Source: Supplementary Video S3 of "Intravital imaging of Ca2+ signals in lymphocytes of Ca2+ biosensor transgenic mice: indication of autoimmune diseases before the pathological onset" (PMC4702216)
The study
The authors made transgenic mice that carry the FRET-based calcium sensor yellow cameleon 3.60 (YC3.60), switched on by Cre, and used them to image calcium in lymphocytes inside living, anaesthetised mice.

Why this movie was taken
It is part of the basic description of B cells in a gut lymphoid organ, the Peyer's patch, of a YC3.60flox/CD19-Cre mouse, in which CD19-Cre drives the sensor in B cells. The mice were kept pathogen-free; no immunization is described for this recording. The patch was surgically exteriorized, immobilized and kept at 37 °C. Single-panel confocal ratio images (YFP/CFP, 458 nm excitation) in rainbow colours; a higher ratio means higher intracellular calcium. The paper does not spell out the colour order; usually blue is low and red high. Natural movements such as gut peristalsis, heartbeat and breathing can shift the tissue. Arrows, if seen, were added by the authors. About 10 min, 1129 frames without delay (about 0.5 s each; many frames in this file are repeats). Clock at top, min:s. Scale bar 25 µm.

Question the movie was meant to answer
Does calcium in Peyer's patch B cells change over time in a living mouse and, if so, in which cells and with what time course?

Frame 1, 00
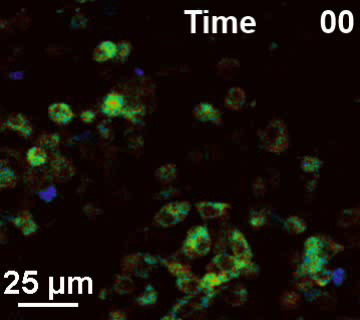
The B cells of a Peyer's patch, the gut's own lymphoid organ, sit beneath an epithelium that delivers gut antigens, and they remain supplied by blood in this anaesthetised mouse. CD19-Cre restricts YC3.60 largely to the B lineage; calcium binding brings its CFP and YFP closer, so the ratio rises. In B cells generally, antigen receptor engagement acts through PLCγ2 and IP3 to empty ER stores, and STIM then opens Orai channels at the surface; chemokines can also raise calcium. A quiescent cell pumps calcium back to about 100 nM. The recording asks whether such signals arise here without deliberate immunization, and whether they are brief or sustained.

At the start, most B cells hold a low-to-middle ratio, consistent with resting calcium. Many are round and about 10 µm across, with sensor in a rim around a darker centre, as expected for a cytosolic probe excluded from the nucleus. Others are elongated and packed together, probably in contact. One round cell has a higher-ratio centre, possibly elevated calcium, though speckle in the ratio leaves this uncertain. A few compact, very-low-ratio bodies lack that rim and may be autofluorescent cells or debris rather than calcium-poor B cells. One frame cannot separate a transient from a stable difference.

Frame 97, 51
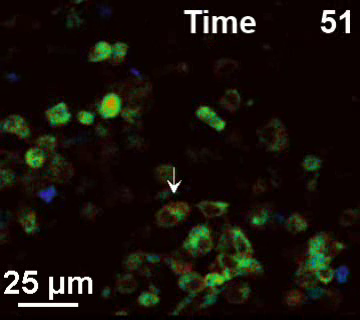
Two B cells at the edge of the packed group signal in brief pulses of their own while the rest stay near rest. The authors first mark the flattened cell beside the oval one; its rim ratio rises at about 12 s and is back by 15 s. The oval cell is quiet then, but climbs within about 3 s to a high ratio at 25 s and recovers by about 31 s. It fires again at 48 s, reaching nearly the same height, and at 51 s it is already falling, which is why its signal looks patchy. Neighbours in the same plane stay level at each peak, which argues against tissue motion or a shared stimulus.

Such a fast rise and recovery suggests IP3-driven ER release, perhaps with some Orai entry, then clearance by SERCA and plasma-membrane pumps. The trigger, whether antigen, chemokine or contact, is not visible. Lymph-node T cells also show brief calcium transients without specific antigen (PMC5747518), so antigen need not be involved.

The round cell's high-ratio centre persists and looks somewhat broader, so it was not just speckle; sustained calcium elevation is plausible, though a stressed cell could look similar. Another B cell stretches into a rod at a mid-range ratio, probably crawling, without an obvious calcium surge.

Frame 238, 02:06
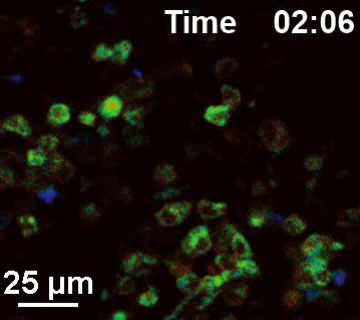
The oval B cell keeps signalling in pulses, returning to near-resting calcium between them. Its 48 s pulse is over by about 01:00; the next starts at 01:55, is high throughout the cell at 01:56 to 01:58 and is back near rest by about 02:03. It is as strong as the one at 25 s, so repeated release refills and empties the store at uneven intervals (about 23 s, then 69 s) rather than fading.

Other B cells fire on their own schedule. The flattened neighbour pulses again at 01:16 to 01:20 while the oval cell is quiet. At 01:45 a cell in the far-right cluster, beside a very-low-ratio body, rises within about 2 s and recovers by 01:49. A dim cell to the lower left of the round cell rises at about 01:01 and again at 01:57; that second rise coincides with the oval cell's, but the two lie about 60 µm apart and cells between them stay level, so chance is likely.

The round cell stays elevated for the whole interval, although its high-ratio centre softens slightly. Slow clearance, a change in focal depth or a stressed cell could each explain this.

The rod-shaped B cell shortens into a compact body and meets a dimmer neighbour, probably through actomyosin-driven reshaping. Its own ratio stays mid-range, so neither the shape change nor the apparent contact brings an obvious surge in that cell.

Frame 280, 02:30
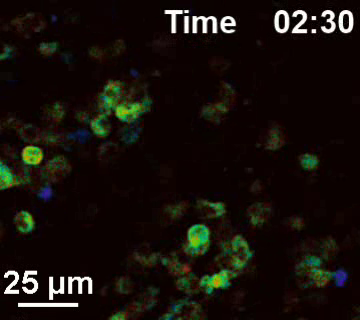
The B cells stay near their earlier calcium levels until 02:25. The oval cell shows no clear new pulse for about 20 s, and the shortened rod-shaped cell remains beside its dimmer neighbour at a mid-range ratio, so this apparent contact triggers no obvious surge in it. The round cell stays elevated, although its high-ratio centre weakens slightly, consistent with slow, partial calcium clearance.

By 02:30 many cells have faded or been replaced together, while several very-low-ratio bodies remain near their former places. The tissue has probably shifted in depth, perhaps through peristalsis, so a different layer of B cells is being sampled; crawling cells would not all change at once. The round cell can no longer be identified confidently, so its calcium need not have fallen.

A compact, rimmed B cell to its lower left now looks brighter and slightly higher in ratio. It has been in view from the start at a mid-range ratio, so the plane probably now cuts it more squarely rather than catching a new signal. The oval cell has faded with the tissue, so its calcium cannot be judged here.

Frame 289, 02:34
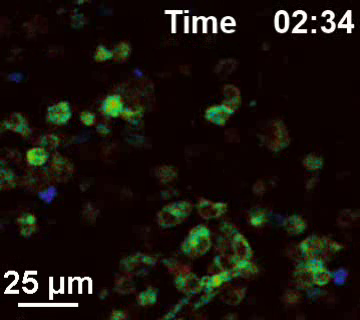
The tissue swings back toward its earlier depth, and the B cells seen before the shift return largely unchanged, so most of this turnover is movement of the patch rather than calcium signalling. The plane drifts slightly further until 02:32, starts to reverse by 02:33 and is largely restored at 02:34. A slow peristaltic contraction and relaxation would fit.

A round B cell with a high-ratio centre reappears where the elevated cell had been, almost certainly the same cell. Its disappearance was therefore optical, and its calcium probably remains raised, which favours a sustained state over a passing pulse. What looks like the shortened rod-shaped cell also returns beside its dimmer neighbour, still without a surge.

The compact, rimmed cell falls back from slightly raised to its usual mid-range ratio exactly as the depth is restored, so the small rise came from the slice, not from calcium release. The oval cell also returns, near rest: the shift hid it but brought no lasting change.

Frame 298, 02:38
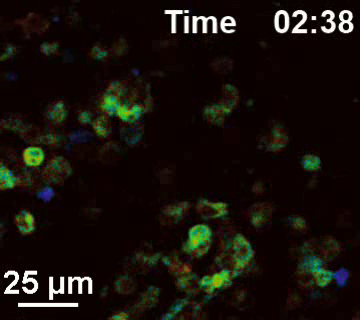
The Peyer's patch holds nearly still until 02:37, then moves to another depth within about a second, as at 02:30. At 02:38 many B cells thin out together while others come into view, and only the tissue carrying them can explain such a synchronous change. This repeat fits recurring gut movement, perhaps peristalsis, rather than a wave of calcium signalling.

The compact, rimmed B cell behaves as it did in the first shift: patchy while the earlier depth is in view, then a complete, bright rim around its darker nucleus at 02:38. Its ratio stays around mid-range in both planes, far below the level of a pulse. The changed rim therefore reports where the cell is cut, not sustained store release or Orai entry.

The round cell keeps its high-ratio centre until 02:37, then only a smaller, lower-ratio profile remains beside newly exposed cells, so its calcium cannot be judged. The oval cell thins out with the tissue, so its calcium cannot be judged at 02:38 either.

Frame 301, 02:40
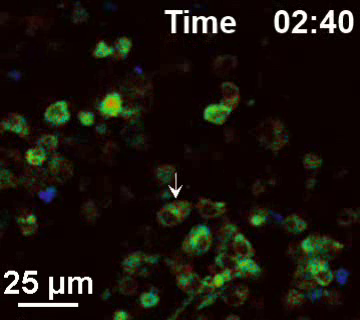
The Peyer's patch swings back toward its earlier depth, again probably through gut movement, and the B cells return near their previous calcium levels. Cells thin out or reappear together over about two seconds, so this is not a coordinated calcium response.

The round B cell regains its high-ratio centre as its larger profile returns, small at 02:39 and broad by 02:40. Its second reappearance with the movement strengthens the case for sustained elevation, though a stressed cell is still possible. The compact, rimmed cell turns patchier at an unchanged mid-range ratio, much as at 02:34, so only its slice has changed. The small, bright profile in the packed group also stays around mid-range.

The authors' arrow now marks the oval B cell at the edge of that group, the one that has pulsed before. Its nucleus lies toward one end, leaving a thicker wedge of cytoplasm at the other, so one cell can look like two. At 02:40 it is near rest, apart from a slightly higher patch along its rim no larger than ratio speckle.

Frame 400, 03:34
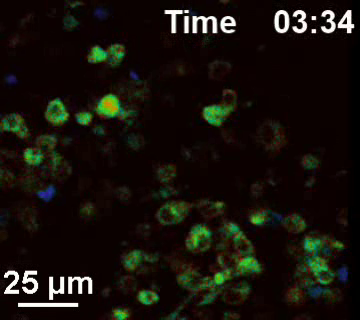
The oval B cell the authors marked fires again within seconds of the tissue settling. Its ratio climbs from about 02:42, is highest at 02:44 to 02:45 across both its nuclear end and its thicker cytoplasm, and is back near rest by 02:48. The plane is steady by then and the cells around it hold level, so this is calcium, probably another IP3-driven release cleared by pumps.

The dim cell touching the shortened rod-shaped cell also fires. At 03:14 its whole rim and the lobe at the contact rise within about a second and settle over the next few seconds; a weaker rise in that lobe accompanies the oval cell's pulse at 02:44. The rod-shaped partner stays at mid-range, so the signal does not cross the contact. The cells had already been touching for a minute or more, so first contact is an unlikely trigger.

The round cell keeps its raised centre through 03:34, at an intermediate ratio below these pulse peaks. Minutes of elevation in a steady plane favour continuing Orai entry or impaired calcium extrusion; a stressed cell would look similar. Left of it, another B cell changes from rounded to pear-shaped at a steady ratio, probably through cortical actomyosin.

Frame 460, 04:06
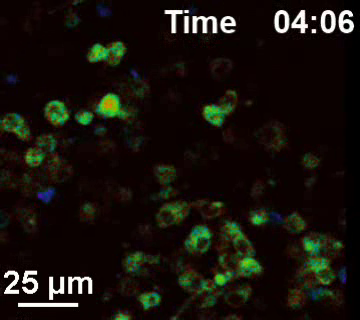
The B cells hold their calcium set points for another half minute, and the movement here comes from individual cells reshaping, not signalling. The round cell keeps its high-ratio centre throughout in a nearly steady plane. Its calcium entry and extrusion are probably balanced at an elevated level, although a stressed cell that cannot restore its gradient would look the same.

The pear-shaped B cell to its left rounds up again by about 03:49 and stays round to 04:06, its mid-range rim still surrounding a darker nucleus. Its pear shape was therefore a passing cortical deformation, not polarization for sustained crawling, and neither change brought a clear calcium rise.

The shortened rod-shaped cell becomes more compact by 04:06, and its neighbour's rim fills in beside it. The first cell may have withdrawn a protrusion, though a small depth change could contribute. Both remain around mid-range. The B cell the authors marked also stays near rest, with no clear pulse at these sampled moments.

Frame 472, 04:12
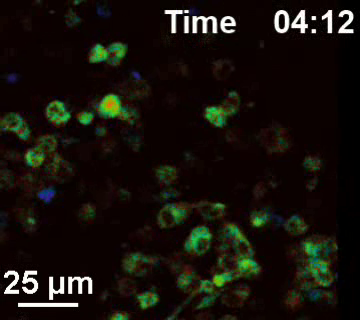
The B cells keep their separate calcium levels over these six seconds, with no clear new pulse. The round cell's centre stays high and its rim lower; small fluctuations in the high-ratio area are no larger than the speckle. Its neighbour to the left, the one that rounded up earlier, keeps a mid-range rim around its nucleus. The oval cell that has pulsed before and the contacting pairs also show no clear surge, so contact alone still does not predict a calcium rise in this patch.

In the packed group, a small compact profile looks slightly higher by 04:12, but the change is too slight to call a pulse. A thin process below it and a strand between two cells above the group become easier to follow. They could be stretched B-cell membranes or protrusions, but a small tissue shift accompanies the change and probably brought them better into the plane, so new outgrowth cannot be inferred.

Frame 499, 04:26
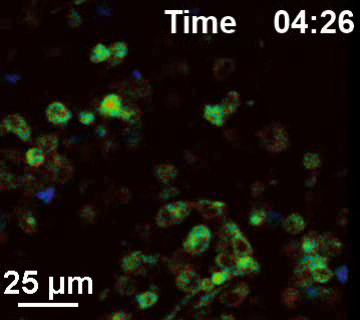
The B cells hold their separate calcium levels for another 14 s, with no clear new pulse in any cell. The round cell keeps its high-ratio centre throughout, so its calcium still shows no recovery toward rest. The small compact profile in the packed group also stays slightly above most of its neighbours through 04:26. This makes a brief pulse less likely and suggests a modest, slow elevation, although a thin, bright profile could also be a cell fragment or only part of a cell.

The oval B cell that has fired before stays at a low-to-middle ratio. Its nucleus is distinct until 04:24 and patchier by 04:26, while a rim in the packed group sharpens in the same two seconds, so a small depth change probably explains this better than reshaping or signalling. The thin process below the group persists but becomes more broken, again giving no evidence of outgrowth.

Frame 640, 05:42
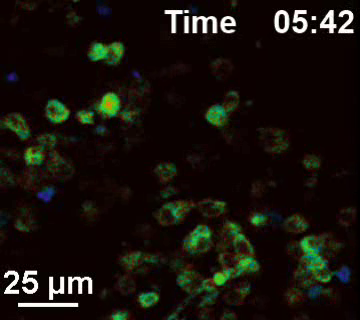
One cell of the contacting pair above the round cell fires a strong, isolated calcium transient. The authors mark the left cell from 04:39, when it is still at rest. At 04:44 its ratio jumps within about a second to one of the highest levels seen so far, filling the whole cell, then falls to about half by 04:47 and is near rest again by about 04:53. The right partner, in contact throughout, stays mid-range. A jump and decay this fast fits IP3-driven store release followed by pump clearance. The signal does not pass to the partner, which argues against freely shared cytoplasm and against touch as a sufficient trigger.

The round cell keeps its raised centre. The small compact profile in the packed group does not: slightly raised until about 05:00, it is level with its neighbours by about 05:40, so its modest elevation lasted only a minute or two, or its depth changed.

The round cell's left neighbour becomes pear-shaped again by 04:39, stays tapered until about 05:04, then rounds up by 05:17, all near a mid-range ratio. This repeats its earlier change and fits recurrent actomyosin contraction and relaxation of the cortex without a large calcium rise.

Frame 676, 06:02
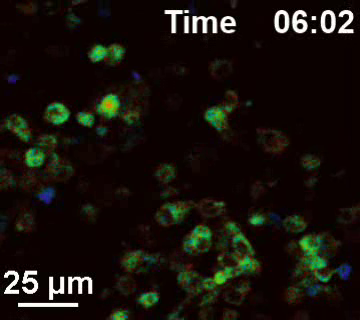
The B cells hold their separate calcium levels for another 20 s, and the clearest activity is one cell changing shape. The shortened rod-shaped cell, fairly round at 05:42, tapers away from its dimmer neighbour by 05:45 and remains wedge-shaped to 06:02 with its contact intact. Cortical actomyosin probably drives this, perhaps as a protrusion or trailing tail, but the cell body hardly moves, so crawling is not shown. Its ratio stays low to middle, so this reshaping occurs without an obvious calcium surge.

The round cell keeps its high-ratio centre and shows no recovery. The small compact profile in the packed group now reads no higher than the cells beside it. The round cell's left neighbour stays rounded at mid-range.

Lower left of that neighbour, the compact, rimmed B cell keeps a mid-range ratio throughout; slightly higher patches on it come and go within the speckle, so it is neither firing nor clearing calcium.

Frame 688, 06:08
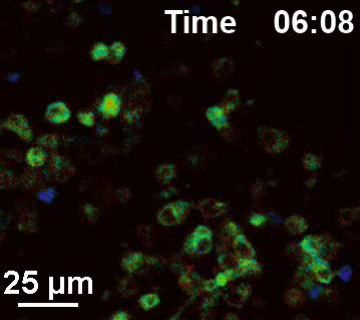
The B cells keep their separate calcium levels for another six seconds, with no clear new pulse and no new shape change. The round cell's centre stays high and only its extent flickers, so it is not returning to rest. The small compact profile in the packed group stays level with its neighbours.

The rimmed B cell to the lower left of the round cell's left neighbour shows faint, slightly higher patches at 06:04, fewer at 06:06 and more again at 06:08. Its overall ratio does not change, so this is ratio speckle or a small depth change rather than calcium release and clearance.

The former rod-shaped cell stays wedge-shaped and in contact with its neighbour, still without a surge. In the cluster at the far right, one B cell's crescent fills into a more complete rim by 06:08 as the tissue shifts slightly, so it has more likely come better into the plane than begun to signal.

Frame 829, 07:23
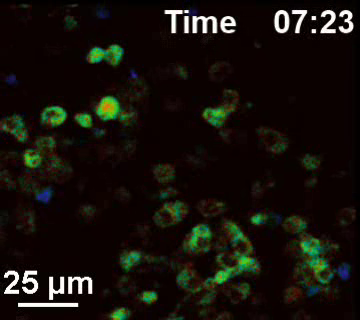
Several B cells fire one after another within about 16 s, each alone. The dim cell touching the wedge-shaped cell rises at 06:23 to 06:27. Its wedge-shaped partner stays level, so contact again does not carry the signal. A rimmed cell in the packed group, just below the oval cell, climbs within about 2 s to a high ratio at 06:31, when the authors mark it, and is back at its starting level by about 06:37. The oval cell that pulsed earlier is visible beside it and stays at rest, so a second cell in this corner can signal. A cell at the field's edge, left of the rimmed pair, rises from 06:35, peaks at 06:36 and recovers by 06:41.

Neighbours in the same plane do not follow, which argues against tissue movement, and the separate onsets argue against one shared stimulus, although a diffusing cue that reaches cells at different times is not excluded. IP3-driven store release, perhaps with brief Orai entry, then pump clearance would fit each one. A very dim cell in the open area may also rise at 07:04 to 07:12; its weak signal makes this less sure.

The round cell stays raised throughout, so transient and sustained calcium states coexist here.

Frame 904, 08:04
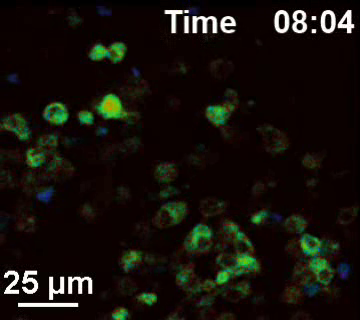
The persistently high-calcium B cell now reshapes without losing its elevation. It is round until about 07:36, narrows at the top by 07:50, and by 08:04 has a broad base whose corner reaches toward its dim right-hand neighbour. Cortical actomyosin contraction or a short actin-driven protrusion is probable, though a small depth change could alter the outline. Its high-ratio interior persists, so calcium still shows no return to rest. Active reshaping would argue against a cell that has lost all function, but a stressed cell can also deform, so this does not settle the cause.

To its left, a small B cell is tapered at 07:23 and compact by 07:50, while the larger rimmed cell beyond goes from oval to round. Both stay near mid-range, so shape change again needs no large calcium rise. The cell below the oval one that fired at 06:31 shows no second pulse, the oval cell itself stays at rest, and the small compact profile in the packed group stays level with its neighbours.

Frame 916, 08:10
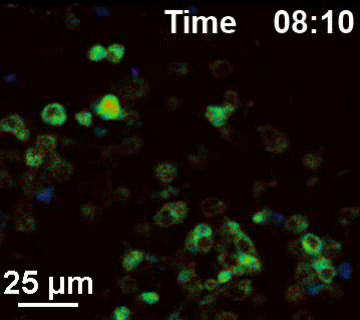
The B cells keep their separate calcium levels for another six seconds, with no clear new pulse. The persistently high-calcium cell holds its high-ratio interior and broad base through 08:10. Its elevation therefore still shows no recovery, and its new shape lasts beyond a single moment.

The corner reaching toward its dim right-hand neighbour is less secure. It is drawn out at 08:04, shorter by 08:08, and at 08:06 and 08:10 its tip has a lower ratio than the cell body. A small protrusion could be retracting, but the tip may instead belong partly to the neighbour, so the short actin-driven protrusion I suggested earlier is now less certain.

The cell that fired at 06:31 and the oval cell above it both stay near rest, and the small compact profile in the packed group is no higher than its neighbours. The bridge between the contacting pair thickens and thins without a lasting trend, most likely from slight tissue movement, so neither separation nor calcium signalling can be inferred there.

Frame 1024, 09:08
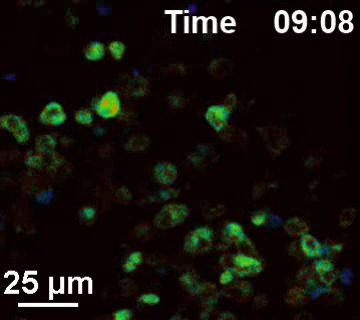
The left B cell of the contacting pair fires a second calcium transient, and the pair later moves apart. The authors mark the cell from 08:17; its ratio rises at 08:20, is high at 08:21 to 08:22 and is back near rest by about 08:25, smaller and shorter than its strong transient at 04:44. The right partner again stays mid-range, although a bridge still joins the two, so calcium does not spread freely through it. At 08:22 a cell in the far-right cluster, beside a very-low-ratio body, also rises for about 4 s. The two lie tens of micrometres apart with unchanged cells between them, so coincidence is likelier than a shared signal.

The bridge is present at 08:49, barely visible at 08:58 and has given way to a gap by 09:08. The cell centres move 1 to 1.5 µm apart, about 40 s after the transient, so a calcium trigger for separation is not shown. Adhesion release and cortical contraction are probable, though a thread could remain out of plane. The last stage of cell division could also leave such a bridge, but no division was seen.

The high-calcium cell tapers upward around 08:38 to 08:49, then becomes more oval, all without losing its elevation, so it is mechanically active.

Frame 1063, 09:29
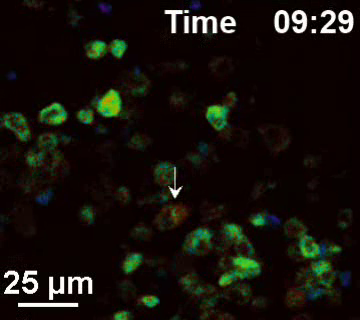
The oval B cell at the edge of the packed group starts a calcium rise while its neighbours stay at their set points. It is the cell that pulsed repeatedly before 02:48 and has been quiet for well over six minutes, so its signalling comes in a cluster and then, after a long silence, singly. It is low to middle when the authors mark it at 09:25, and still so at 09:27. By 09:28 its ratio is climbing, and at 09:29 it is high in both the end with the nucleus and the thicker cytoplasm, as expected if one cell responds as a whole. The unchanged cells around it argue against tissue movement. An onset within about 2 s fits IP3-driven store release, perhaps with Orai entry starting. Recovery is not yet visible.

The persistently high-calcium cell tapers upward again without losing its elevation. Faint signal reappears between the separated pair, so a thin connection may remain between them.

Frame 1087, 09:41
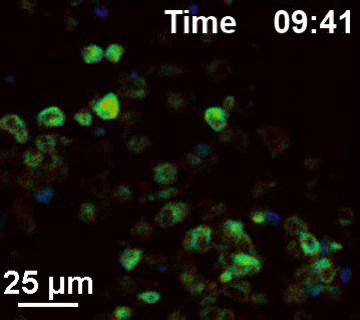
The oval B cell clears its calcium almost as quickly as it raised it, completing a transient of roughly 5 s from the first rise at 09:28. Its ratio is high at 09:29, lower and patchy at 09:31, with the strongest remainder in its thicker cytoplasm away from the nucleus, and back at low to middle by 09:33, where it stays through 09:41. The cell's outline persists as its ratio falls and its neighbours hold steady, so clearance is likelier than loss of focus. SERCA and plasma-membrane pumps probably outpaced a short IP3-driven release; sustained Orai entry is unlikely. The pulse is slightly lower and shorter than the cell's first strong ones, which could reflect a weaker stimulus or less complete store filling.

The persistently high-calcium B cell broadens toward its left neighbour, forming a corner by 09:41, without recovering. The corner may be a protrusion or partly the dim profile beside it. In the separated pair, faint signal still crosses the gap, so a thin connection remains possible.

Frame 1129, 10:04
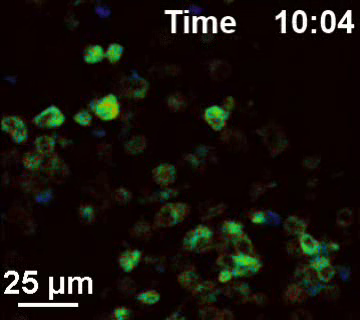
The B cells finish the recording at their separate calcium set points, with no clear new pulse, while one keeps reshaping. The larger rimmed cell, beyond the small one to the left of the persistently high-calcium cell, is oval until about 09:49, then tapers away from that cell by 09:53 and stays drawn out to 10:04. Its blunt end hardly moves and its ratio stays near mid-range, so actomyosin contraction or a short protrusion is likelier than crawling, again without a calcium surge.

The high-calcium cell still shows no recovery. By 10:04 a low-ratio profile sits at its left corner, so the protrusion I suggested there was probably partly a neighbour. The oval cell that fired at 09:29 stays near rest, consistent with full clearance. A faint thread still joins the pair that moved apart, so their detachment was incomplete or a thread had only left the plane.

Over ten minutes, a minority of B cells fired brief transients lasting seconds, almost always alone. The oval cell fired five times and several others once or twice, while most cells never fired and one round cell held an intermediate, raised level. What triggered either state remains unseen.

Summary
In this Peyer's patch, calcium is regulated cell by cell. Most YC3.60-expressing B cells hold low-to-middle ratios, consistent with pumps balancing leak and entry. Against this background about nine profiles fire some 18 brief transients, the dimmest less certain. The oval cell at the edge of the packed group fires five times (0:25, 0:48, 1:57, 2:44, 9:29), four within 2.5 min and one after over six quiet minutes. Its flattened neighbour fires at 0:13 and 1:16, the cell below it at 6:31, and the left cell of the contacting pair at 4:44 and 8:22. Rises take 1 to 3 s and most are over within 4 to 10 s, which fits IP3-driven store release and pump clearance, though neither was tested. One round cell stays raised whenever it can be identified, at an intermediate ratio below the pulse peaks. Synchronous turnover of cells between 02:28 and 02:40 reversed and was tissue movement, probably peristalsis. Several cells repeatedly tapered and rounded, probably through cortical actomyosin, without clear calcium surges.

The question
Yes, for a minority of cells. Calcium changes in B cells of the living mouse as isolated single-cell transients; the clearest are the oval cell at 0:25 and 1:57, the pair's left cell at 4:44 and the cell below the oval at 6:31. In each, one cell rises and recovers at constant brightness while its neighbours hold level. Nearly all other profiles followed show none. The transients do not spread to touching cells, and contact alone does not trigger them. Firing is irregular: intervals in the oval cell range from 23 s to about 400 s. The ratio is uncalibrated, although the same sensor's response to ionomycin in isolated spleen cells confirms that the high end of the scale is high calcium. Dim cells are too noisy to exclude small events, depth shifts hide 2:28–2:40, and this is one patch. Triggers are not shown. Brief transients without specific antigen are known in lymph-node T cells (PMC5747518), and transient as well as sustained responses follow antigen-receptor stimulation of B cells (PMC8060033), so either source is possible.

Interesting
1. The oval cell's pulses cluster early, then stop for over six minutes. It may meet an intermittent stimulus, such as antigen on a dendritic cell, or have an intrinsic bursting state. I am confident of the timing, not the cause. Labelled follicular dendritic cells and a Nur77 reporter of antigen-receptor signalling would help.

2. The round cell's ratio is highest in its interior, with no clear dark nucleus, for ten minutes while it reshapes. It could be an antigen-engaged B cell or a stressed one. I am confident of the persistence, not the cause. A viability dye and Orai inhibition would help.

3. The pair's left cell fires twice while joined to its partner, which never follows; the two then move 1 to 1.5 µm apart (08:19–09:08), yet a faint thread remains at 10:04. The lack of spread favours touching cells or a sealed late division bridge over open cytoplasm, though a narrow bridge could attenuate calcium. The separation is fairly secure, its nature unknown. Midbody and membrane markers in z-stacks would distinguish these.

